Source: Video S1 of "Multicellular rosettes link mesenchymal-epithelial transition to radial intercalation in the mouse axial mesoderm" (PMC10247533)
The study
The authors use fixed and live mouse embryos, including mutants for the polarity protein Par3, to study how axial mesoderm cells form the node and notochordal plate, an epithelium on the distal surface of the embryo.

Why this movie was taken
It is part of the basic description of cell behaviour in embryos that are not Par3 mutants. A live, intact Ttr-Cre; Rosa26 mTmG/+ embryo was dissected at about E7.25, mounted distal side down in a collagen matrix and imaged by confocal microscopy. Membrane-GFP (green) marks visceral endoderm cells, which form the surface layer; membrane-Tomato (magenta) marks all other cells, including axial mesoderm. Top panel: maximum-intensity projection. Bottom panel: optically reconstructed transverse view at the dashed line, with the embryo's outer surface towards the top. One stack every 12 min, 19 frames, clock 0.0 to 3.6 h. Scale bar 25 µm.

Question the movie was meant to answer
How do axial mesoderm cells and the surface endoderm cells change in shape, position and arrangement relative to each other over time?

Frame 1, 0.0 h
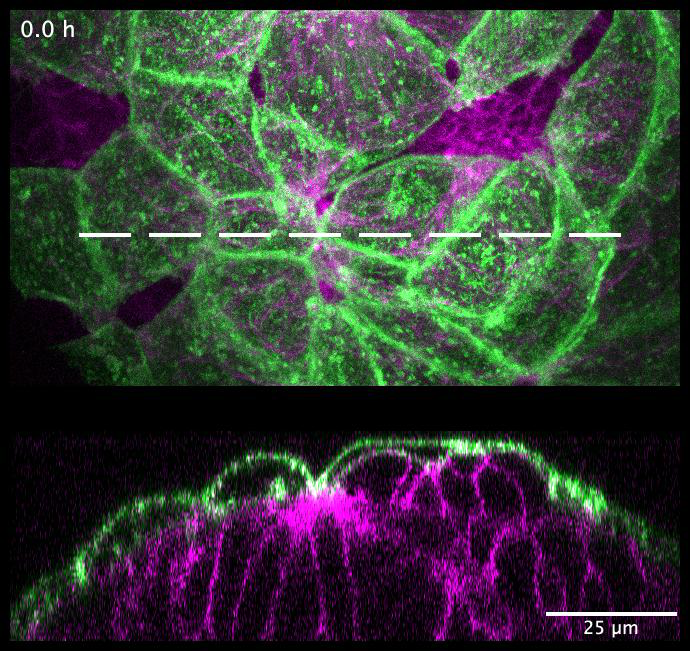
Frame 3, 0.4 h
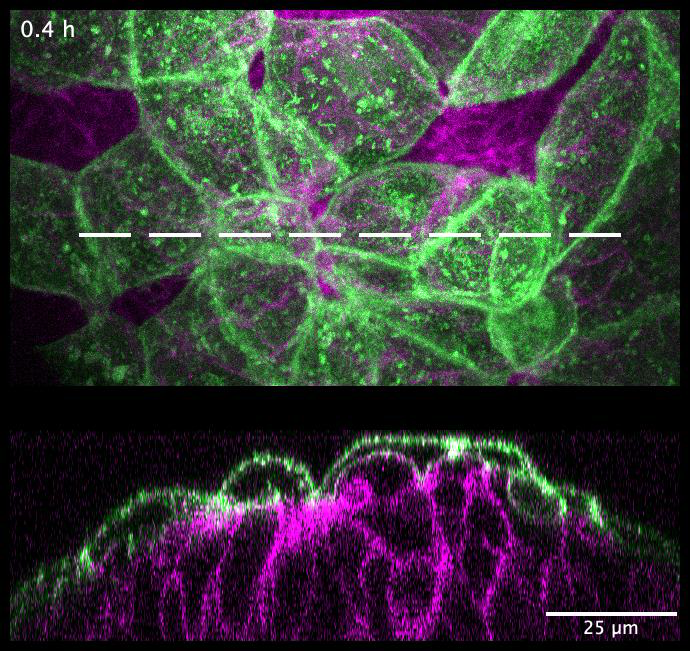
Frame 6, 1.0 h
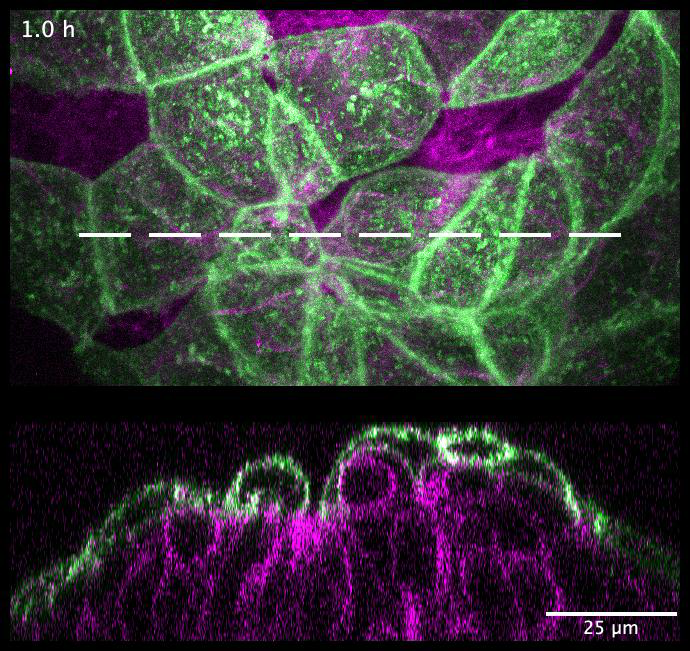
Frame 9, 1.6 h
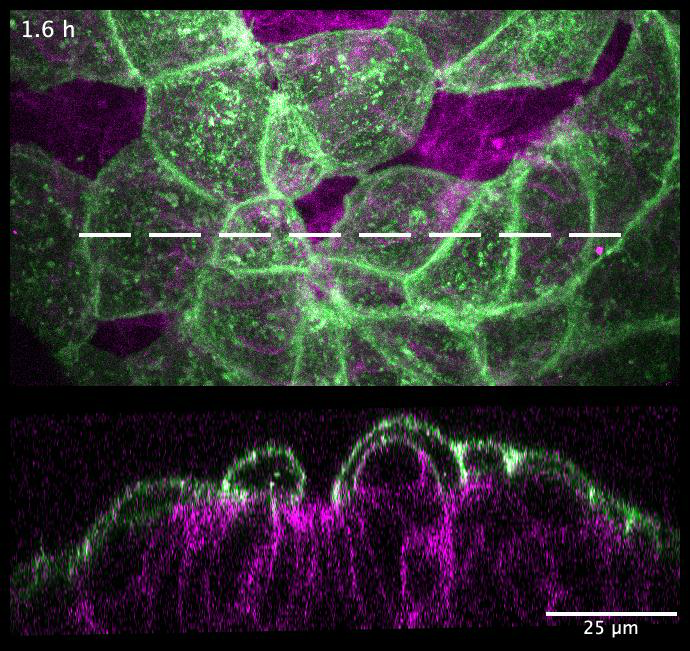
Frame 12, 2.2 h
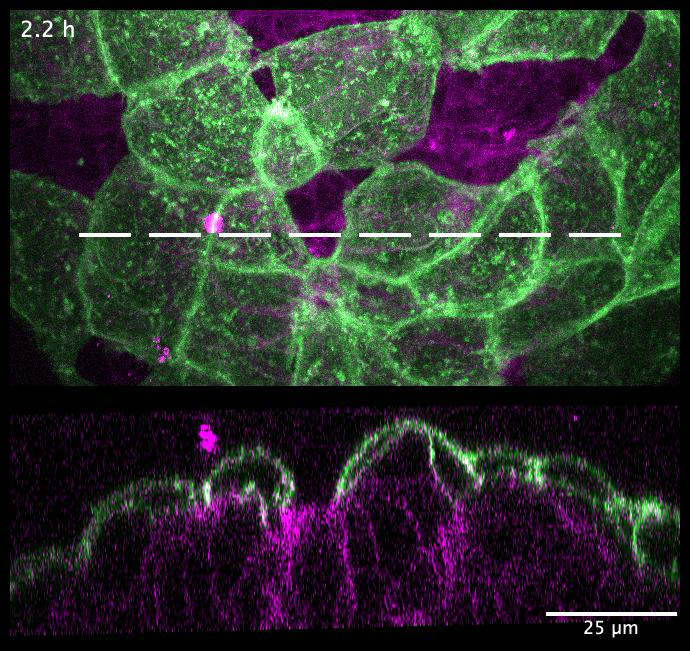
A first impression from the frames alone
A shared Tomato focus lies under the endoderm contact before it opens, and several cells then appear together in one patch. Frames: at 0.0 h a dense Tomato focus with borders descending from it sits where the endoderm dips. The wedge opens over this area from about 0.8-1.0 h and lengthens until 3.6 h, while the recessed floor changes from a focus to a flatter band with several borders funnelling into it. Knowledge: axial mesoderm enters the surface epithelium between visceral endoderm cells, and converging bottle-shaped tips resemble rosettes or apical constriction centres. Inference: the cells may build a common apical domain while still covered, then emerge as a group instead of intercalating one by one.

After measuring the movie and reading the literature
Mesoderm cells surface together as a rosette
In one place in one mouse embryo, mesoderm cells gather around a membrane-rich point under a dip in the outer layer, and the outer cells then part over it; this is the rosette behaviour that the source paper made the movie to show.

First the limits. This is one focus and one opening in one embryo. No apical marker is present and cells cannot be tracked in a rendered movie, so neither a shared apical domain nor joint emergence of the same cells can be tested here.

The node forms when axial mesoderm cells come up through the visceral endoderm. The first reader saw a Tomato focus under a meeting point of endoderm cells and later a patch with several cells, and inferred group emergence.

Most of the observation holds. In frames 1-3 the focus is about five times brighter than tissue below, with little green. Following the surface, the central cleft has more Tomato beneath it than any other detected cleft in 19 of 19 frames, and borders funnel to it. At the section line the gap appears only at frame 8 and reaches about 11 µm. The opening grows from about 3 to 157 µm², and a border in its floor shows at least two cells.

Several details fail. Small gaps flank the line already in frame 1. The signal is a band 17-18 µm wide at the start and no wider later, so a focus turning into a flatter band is not shown. Whether it dims depends on the measure. Another cleft also reaches the 88th-95th percentile in frames 4-6.

The best explanation is an endoderm-contacting rosette that joins the surface. In control movie S2, 2 of 2 conspicuous ZO-1 foci open into multi-cell meshes, starting small and enlarging, while a third stays covered. Progressive exposure of cells from one rosette therefore remains possible. Par3 mutants also make clusters, so S5 is no negative control.

This is the source paper's central result. The legend calls the movie 'Radial intercalation of an axial mesoderm rosette', and Fig. 3M marks this focus as the rosette center. The authors tracked 17 rosettes in 7 embryos, 12 of which intercalated, and rarely saw single-cell emergence. Figures 2, 5, 6 and S6 add subsurface junctions, cluster emergence, and aPKC at rosette centres that is reduced in Par3 mutants. The common apical domain is thus supported by their fixed embryos, not by this movie.

What remains is a gap that spread sideways from an existing edge, 1 of 1 opening, seen in projection only. The reading is largely right, but it is not new, and interest is low.

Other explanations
1) Tangentially cut or crowded membrane at a dip, without apical identity. For: the signal is a wide band, and another cleft reaches the 88th-95th percentile in frames 4-6. Against: the central cleft is the strongest cleft in 19 of 19 frames, borders funnel to it, and ZO-1 foci in S2 behave alike. About 0.06. 2) One-by-one emergence. For: the opening grows gradually in S1, the S2 patches also start small and enlarge, and cells were not tracked. Against: at least two cells in the S1 patch, and the paper says single-cell emergence was rarely observed. Cells may be exposed progressively from one rosette, which is compatible with the main reading; truly independent single-cell entry about 0.03. 3) Epiblast apices: the epiblast apex faces the inner cavity (established knowledge), whereas this site becomes exposed outside; below 0.02. 4) Display or bleaching: same-frame ratios and ranks handle global change; it cannot make the opening.

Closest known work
PMC10247533, opened in part (first 24,000 characters, searched passages, Figs 2, 3, 5, 6, S2, S6): the source paper; same focus, same movie, same conclusion, plus 17 tracked rosettes, polarity staining and mutants. Nothing is left as new in the main claim. Only the sideways spread of the gap is not described in the passages I read. It cites earlier reports of wedge-shaped cells in fan-shaped groups or rosettes (refs 48, 50, 52), not opened. PMC9545526 (abstract only): single Drosophila enteroblasts form an apical domain under existing junctions; same covered-apex logic, single cells. PMC3274502 (abstract only): planar rosettes within mouse visceral endoderm; no radial emergence of mesoderm.

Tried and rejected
Missing tests: 3D cell tracking and apical staining in this embryo cannot be done from a rendered movie. Claim dropped after checking: that the focus dims and flattens on opening; the surface-following value does not fall and the band is not wider later. Lateral peak and width of the band jumped to a flank in frames 5, 7 and 8. Fixed boxes do not follow drift. The surface-following measure subtracts green, which lowers frames 4-5 when endoderm membrane overlaps the focus. Border counts gave no cell number. Two searches for older node papers gave no closer open record.

